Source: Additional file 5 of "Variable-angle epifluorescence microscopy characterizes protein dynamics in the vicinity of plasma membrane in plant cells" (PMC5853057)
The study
The authors use variable-angle epifluorescence microscopy (VAEM), in which a laser enters the sample at a steep, sub-critical angle and lights only a thin layer next to the coverslip, to film organelles, the cytoskeleton and membrane proteins in epidermal cells of living Arabidopsis thaliana seedlings.

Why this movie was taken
It is one of a set of organelle movies (the others show Golgi apparatuses and mitochondria) made to try the method inside intact, walled cells. The caption says it shows endoplasmic reticulum (ER) tubules close to the plasma membrane. The marker is most likely HDEL-GFP, which labels the ER; the yellow is then a display colour. The caption does not give the line, the tissue (cotyledon or leaf epidermis are possible) or any treatment; none is mentioned. Single panel, 30 frames, 512 by 512 pixels, no printed clock or scale bar. The paper quotes 200 ms between frames for related ER imaging, but not for this file.

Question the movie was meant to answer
How is the ER arranged near the cell surface, and does this arrangement change over time, and if so how and where?

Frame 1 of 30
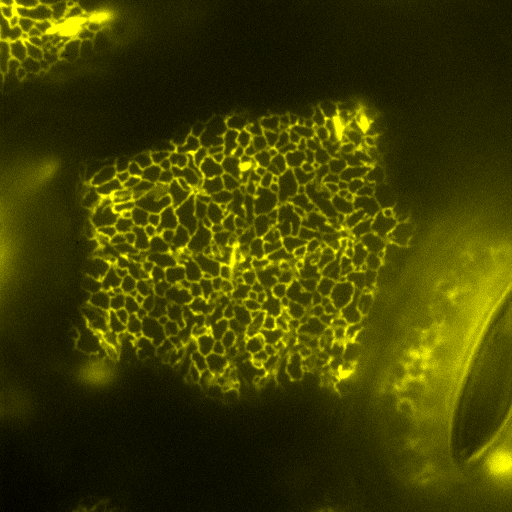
The system is the cortical ER of an epidermal cell, a single continuous membrane spread through the thin cytoplasm between the vacuole and the plasma membrane. In plant cells generally, reticulons help keep the tubules curved, RHD3-type GTPases fuse them at junctions, and myosin XI motors on actin pull and rearrange them, while contact sites such as those containing VAP27 and SYT1 pin parts of the ER to the plasma membrane. The movie can show how pinning and pulling balance out, through which meshes persist and which open, close or shift.

At this moment the central cell, probably a pavement cell, holds an intact, mostly tubular network: thin tubules meet largely at three-way junctions and enclose closed polygons, with a few free ends and small, denser patches that may be cisternae or crowded tubules. The network probably ends where the curved outer cell face leaves the lit layer, so its outline need not be the cell's border. A neighbouring cell has a similar mesh, while beside the stomatal pore a guard cell's ER is blurred, as it lies mostly out of focus. The compact, bright, often elongated bodies are probably ER bodies, β-glucosidase-storing compartments typical of Brassicaceae, though dense ER aggregates are possible. One frame cannot reveal motion.

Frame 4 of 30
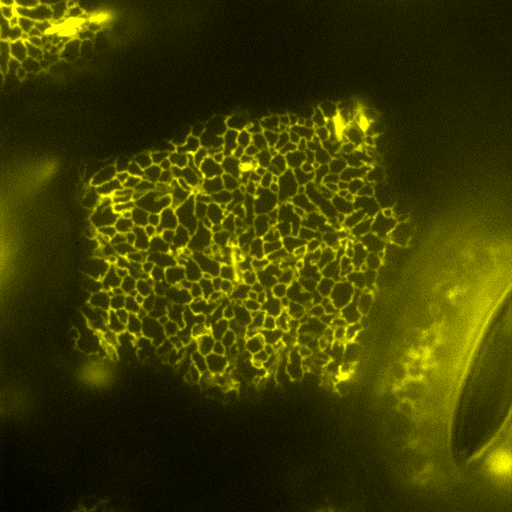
The cortical ER holds most of its architecture while a few elements move through it, so holding forces outweigh pulling over this short span (about 0.6 s if the related 200 ms interval applies here). Most three-way junctions and polygons keep their positions and neighbours, including the star-shaped hub where several tubules converge, as expected if these nodes are anchored to the plasma membrane or steadied by balanced tension; the frames cannot tell which.

The clearest mover is the rod-shaped body at the centre of the cell. Its upper end stays joined to a short cross-tubule while its lower end swings toward the guard cell by about a sixth of the rod's length, mainly in the middle of the interval, and its tip brightens. The small tubule ring beside that end is lost as the mesh there rearranges, while meshes farther off stay put. This argues against sample drift and suggests a body held at one end and pulled or pushed at the other, by actin–myosin, cytoplasmic flow or an attached tubule. Signal also flickers along a straight oblique line running from near the rod's lower end toward the guard-cell side, more than in nearby mesh, as ER moving along an actin bundle would. The compact bodies near the cell's edges barely move.

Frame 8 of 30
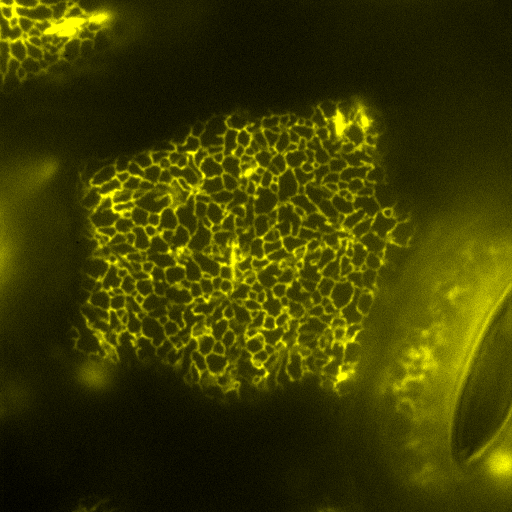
The cortical ER again keeps most of its polygons while a few bodies move or turn within it, so remodelling stays local. The central rod reverses its swing: its lower end moves partway back from the guard cell until the body lies straight, while its upper end hardly moves. A return about the same fixed end does not look like steady myosin-driven travel and supports a body held above while actin, flow or an attached tubule shifts the other end.

The compact body nearer the cell's upper edge turns from crosswise to oblique and moves inward by a little under half its length, fastest late in the interval. Nearby junctions stay put, so it is probably being pulled or carried on its own.

Beside the star-shaped hub, a diffuse ER signal gathers where there had been fainter haze and spreads across the polygon there. A straight tubule that joins the hub to a neighbouring junction bounds this haze; by the last frame its middle is blurring into the haze's edge. This may be a small cisterna forming or deeper ER moving into the lit layer; the frames cannot separate these. The hub itself holds, consistent with anchoring.

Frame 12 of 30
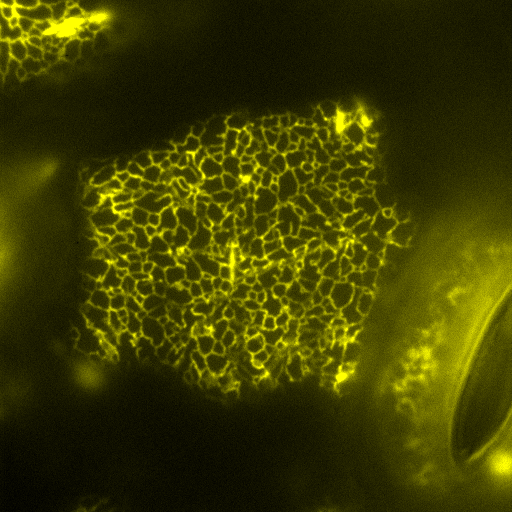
The cortical ER loses a connection beside the star-shaped hub while most surrounding polygons persist. The straight tubule that had joined the hub to the neighbouring junction stops being continuous: by frames 9 and 10 only a short stub remains on the hub, and by frame 11 the far part can no longer be followed where diffuse signal has spread. The polygon it closed is therefore open on that side. A spreading cisterna absorbing the tubule, or the tubule detaching under tension, would look this way; deeper ER covering it is less likely, since the stub ends freely and soon points another way. The haze then thins, and a curved strand appears alongside the narrow tubule loop that was already there, perhaps sheet membrane turning back into a tubule. The hub stays put throughout, so the change happens against a fixed point.

The compact body near the upper edge continues inward, fastest early on, then slows smoothly and looks rounder; since frame 4 it has travelled about its own length. Such a run and slowing fits transient pulling along actin followed by capture in the mesh, although its shortening could be tilting. The central rod stays straight and nearly still. Just beside it, the faint oblique strand becomes more distinct, possibly ER drawn along an actin bundle.

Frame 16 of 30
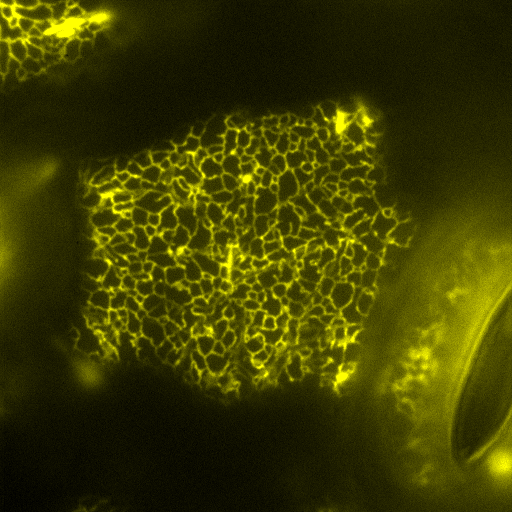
The cortical ER keeps reshaping around fixed points: most junctions and polygons, including the star-shaped hub, hold, while a few elements are displaced between them. The central rod leans again. Its lower end swings a short way away from the guard cell, while its upper end, still at the cross-tubule, shifts less. This continues the pattern of a body held near its upper end, with actin, flow or an attached tubule moving the other.

The faint oblique strand now reads as a nearly straight line running from near the rod's lower end across several polygons. Such straightness suggests ER stretched along an actin bundle, but actin is unlabelled, and the frames do not show that the strand moves the rod.

The body near the upper edge has stopped moving inward, consistent with capture. Beside the hub, the broken tubule does not re-form: the stub remains, with the narrow loop, the curved strand and a fluctuating haze next to it. Near the far-side edge, a junction appears to come apart between frames 14 and 15, leaving a straight tubule with a free, bright tip. A dense patch on that side becomes more compact and elongated, perhaps as its membrane is gathered along a track.

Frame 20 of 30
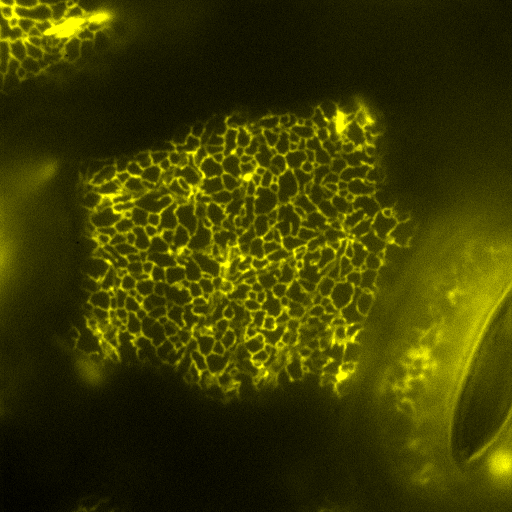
The ER near the central rod reorganises while the surrounding polygons, and the oblique strand ending near the rod's lower end, largely persist. The rod keeps its sharp outline at first, then its lower half drifts slightly farther from the guard cell and loses definition. Around frames 18 and 19 the cross-tubule that had met its upper end loses one arm, so the rod's top becomes a thin line projecting freely beyond it. By the end, a bright knot sits mid-length, where a side tubule joins, with the thin line above it and a broader, fainter band below, and diffuse streaks appear just beyond. A rigid ER body might look this way if its lower part tilted out of the lit layer, but a gathered ER strand or small sheet loosening would fit as well, so calling the rod an ER body is now less secure. Uneven pulling, probably by actin–myosin, or cytoplasmic flow could cause either.

The dense patch on the far side becomes dimmer and more spread out, so its earlier compaction was transient. Beside the hub, the stub of the broken tubule thickens without bridging the gap. The upper-edge body eases a little way back toward the upper edge, so it is held loosely rather than fixed.

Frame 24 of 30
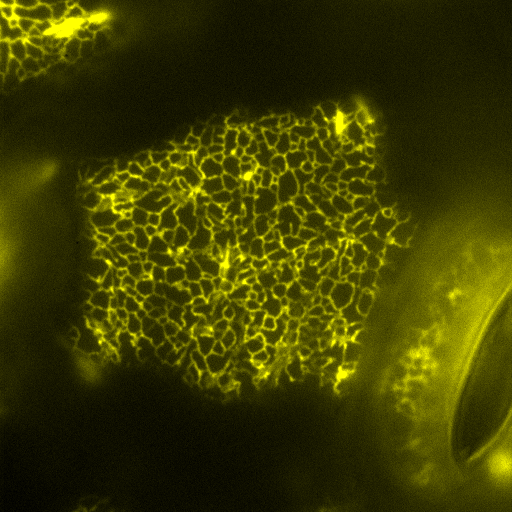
The cortical ER shifts locally towards diffuse, sheet-like membrane while most polygons and the star-shaped hub persist. Between the hub and the hooked tubule, a fan of diffuse signal builds late in the interval over the gap left by the broken tubule, while the narrow loop above it stays clear. The far-side dense patch also spreads, with its short tubules less distinct. These may be small cisternae expanding, and tubules and cisternae are known to interconvert rapidly in plant cells (PMC4033215), but fast-moving tubules or deeper ER entering the lit layer would look similar.

The central rod stays in place but keeps reorganising: its upper part sharpens and brightens into a tapered spike, while its lower part remains a broad, faint band. Tilting of an ER body could still explain this, although a strand or folded sheet drawn to a point, perhaps along actin, fits at least as well. The oblique strand breaks into shorter pieces near the rod, yet the signal along its line keeps fluctuating about as strongly as before, so whatever moves ER there has probably not stopped. The upper-edge body shifts only slightly.

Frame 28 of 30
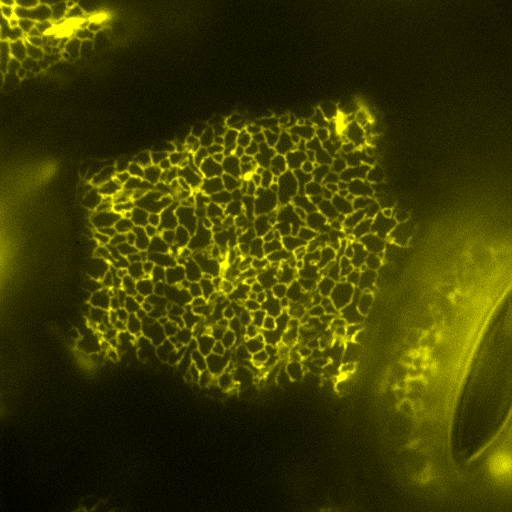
The cortical ER begins to bridge the gap beside the star-shaped hub, while most polygons and the hub keep their places. The fan of diffuse signal draws up into a smaller patch near the narrow loop, and on its lower side thin tubules become discernible by frames 27 and 28, spanning from the neighbouring junction to the tubule that hangs below the hub. This may be the edge of a small sheet turning into tubules, or a new tubule growing across and fusing, which RHD3-type proteins would probably mediate; fast tubules slowing, or deeper ER leaving the lit layer, remain possible. The far-side dense patch shows no such clearing overall: its outer haze recedes, but haze grows on its hub-facing side and stretches as a faint band toward the hub. Along the lower edge, diffuse signal that had built up recedes.

The central rod stays in place while its signal concentrates into a compact knot, with the thin spike above and the faint, broad band below persisting. This shape favours ER gathered at a held point over a simple tilting ER body, although an ER body with attached tubules is not excluded. The upper-edge body lengthens slightly but hardly moves, so rearrangement stays confined to a few sites within a stable mesh.

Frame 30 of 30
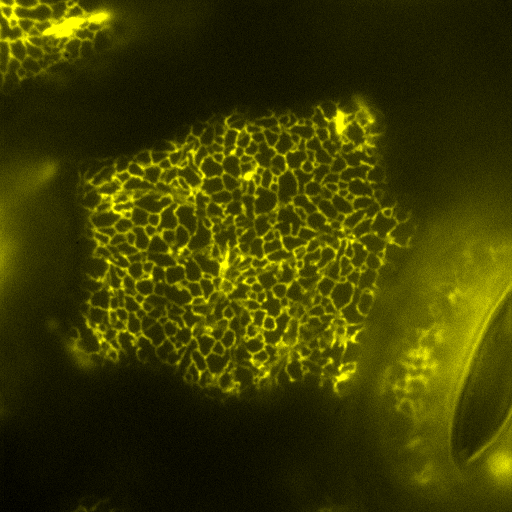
The cortical ER changes little in this last short interval, and what changes is again confined to a few sites. The diffuse patch beside the star-shaped hub spreads and draws out into a streaky band along the strand that links the hub to the far-side dense patch, and it partly hides the thin tubules that had just bridged the gap, so that repair cannot be called lasting. Membrane pulled along an actin bundle would give this shape, but a small, changing cisterna or deeper ER moving through the lit layer would too. The central knot, with its spike and faint lower band, and the upper-edge body stay in place.

Across the movie, then, the ER near the surface is a polygonal tubular mesh in which nearly nine tenths of the tubule length seen at the start still has a tubule at or close to the same place at the end. Remodelling is concentrated at the hub's flank, where one connection was lost, at the central rod, and along a few straight lines, above all the oblique one by the rod. That fits a network held by anchors or balanced tension and reworked locally, probably by actin–myosin. Neither plasma membrane contacts nor actin is labelled, so this mechanism remains an inference.

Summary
The cortical ER is a continuous membrane network between vacuole and plasma membrane. In plant cells generally, tubule-shaping and fusion proteins build it, actin–myosin pulls on it and plasma membrane contacts anchor parts of it; without SYT1 the polygonal network has fewer three-way junctions (PMC5100027). Over 30 frames (about 6 s if the related 200 ms interval applies), the central cell kept nearly nine tenths of its tubule length in place while a few sites remodelled.

The central rod pivoted about its upper end: its lower end swung toward the guard cell by frame 4, partly back by frame 8 and away from the guard cell by frame 16. By frame 20 it had a knot, a thin line above and a broad lower band, which sharpened into a spike and knot by frame 28. The upper-edge body ran inward about its own length by frame 12, stopped, then eased slightly back. Beside the star-shaped hub, diffuse signal gathered by frame 8, and a straight tubule joining the hub to a neighbouring junction was lost between frames 8 and 11. Diffuse signal returned by frame 24, thin tubules bridged the gap by frame 28, and haze partly hid them by frame 30. Membrane near the lower edge became more diffuse by frame 24 and less so by frame 28. This fits local pulling within a held mesh, but no motor, actin or anchor was labelled.

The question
Near the cell surface, the ER forms a mostly tubular mesh of closed polygons, with three-way junctions, some free ends and small dense or sheet-like patches. The arrangement changes locally. Most of the mesh is recognisable from frame 1 to frame 30, whereas the central rod (frames 4, 8, 16 and 20), the hub's flank (frames 8, 11, 24 and 28) and part of the lower edge (frames 1 and 24) visibly reorganise. Change is also concentrated along straight lines, clearest on an oblique line by the rod that stays active throughout. In other plant cells, ER remodels around fixed nodes and needs actin–myosin to do so (PMC7094074), so these lines are probably actin tracks.

The movie answers arrangement clearly, and whether and where it changes fairly clearly. It answers how only partly: true tubule–sheet conversion cannot be separated from fast tubules or depth changes, real rates need the frame interval, and one cell over seconds cannot establish long-term stability.

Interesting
1. A very small ER ring near the guard-cell-facing edge stays open in all frames. In mammalian cells, small ER loops tend to shrink and close under membrane tension (PMC11494354), so an anchor or enclosed organelle may hold this one open. Persistence is fairly certain, cause speculative. Longer films with SYT1 or VAP27 and Golgi or peroxisome markers would test this.

2. A blurred body by the cell's lower corner, opposite the guard cell, shifts a little by frame 12, then moves along the border between frames 16 and 30 while dimming; nearby mesh largely stays put. Deeper cytoplasm may move independently of cortical ER. Motion is fairly certain; its depth and cell are not. Two-plane imaging with latrunculin B or myosin XI mutants would help.

3. Of two compact bodies in the corner above the guard cell, the outer one fades steadily from the start and is almost gone by frame 24, leaving a faint tubule loop, while its neighbour stays bright, so bleaching is not the cause. Leaving the lit layer seems likelier than dispersal, with moderate confidence. Fast z-stacks with a PYK10 or NAI2 marker could decide, and also test whether these are ER bodies.

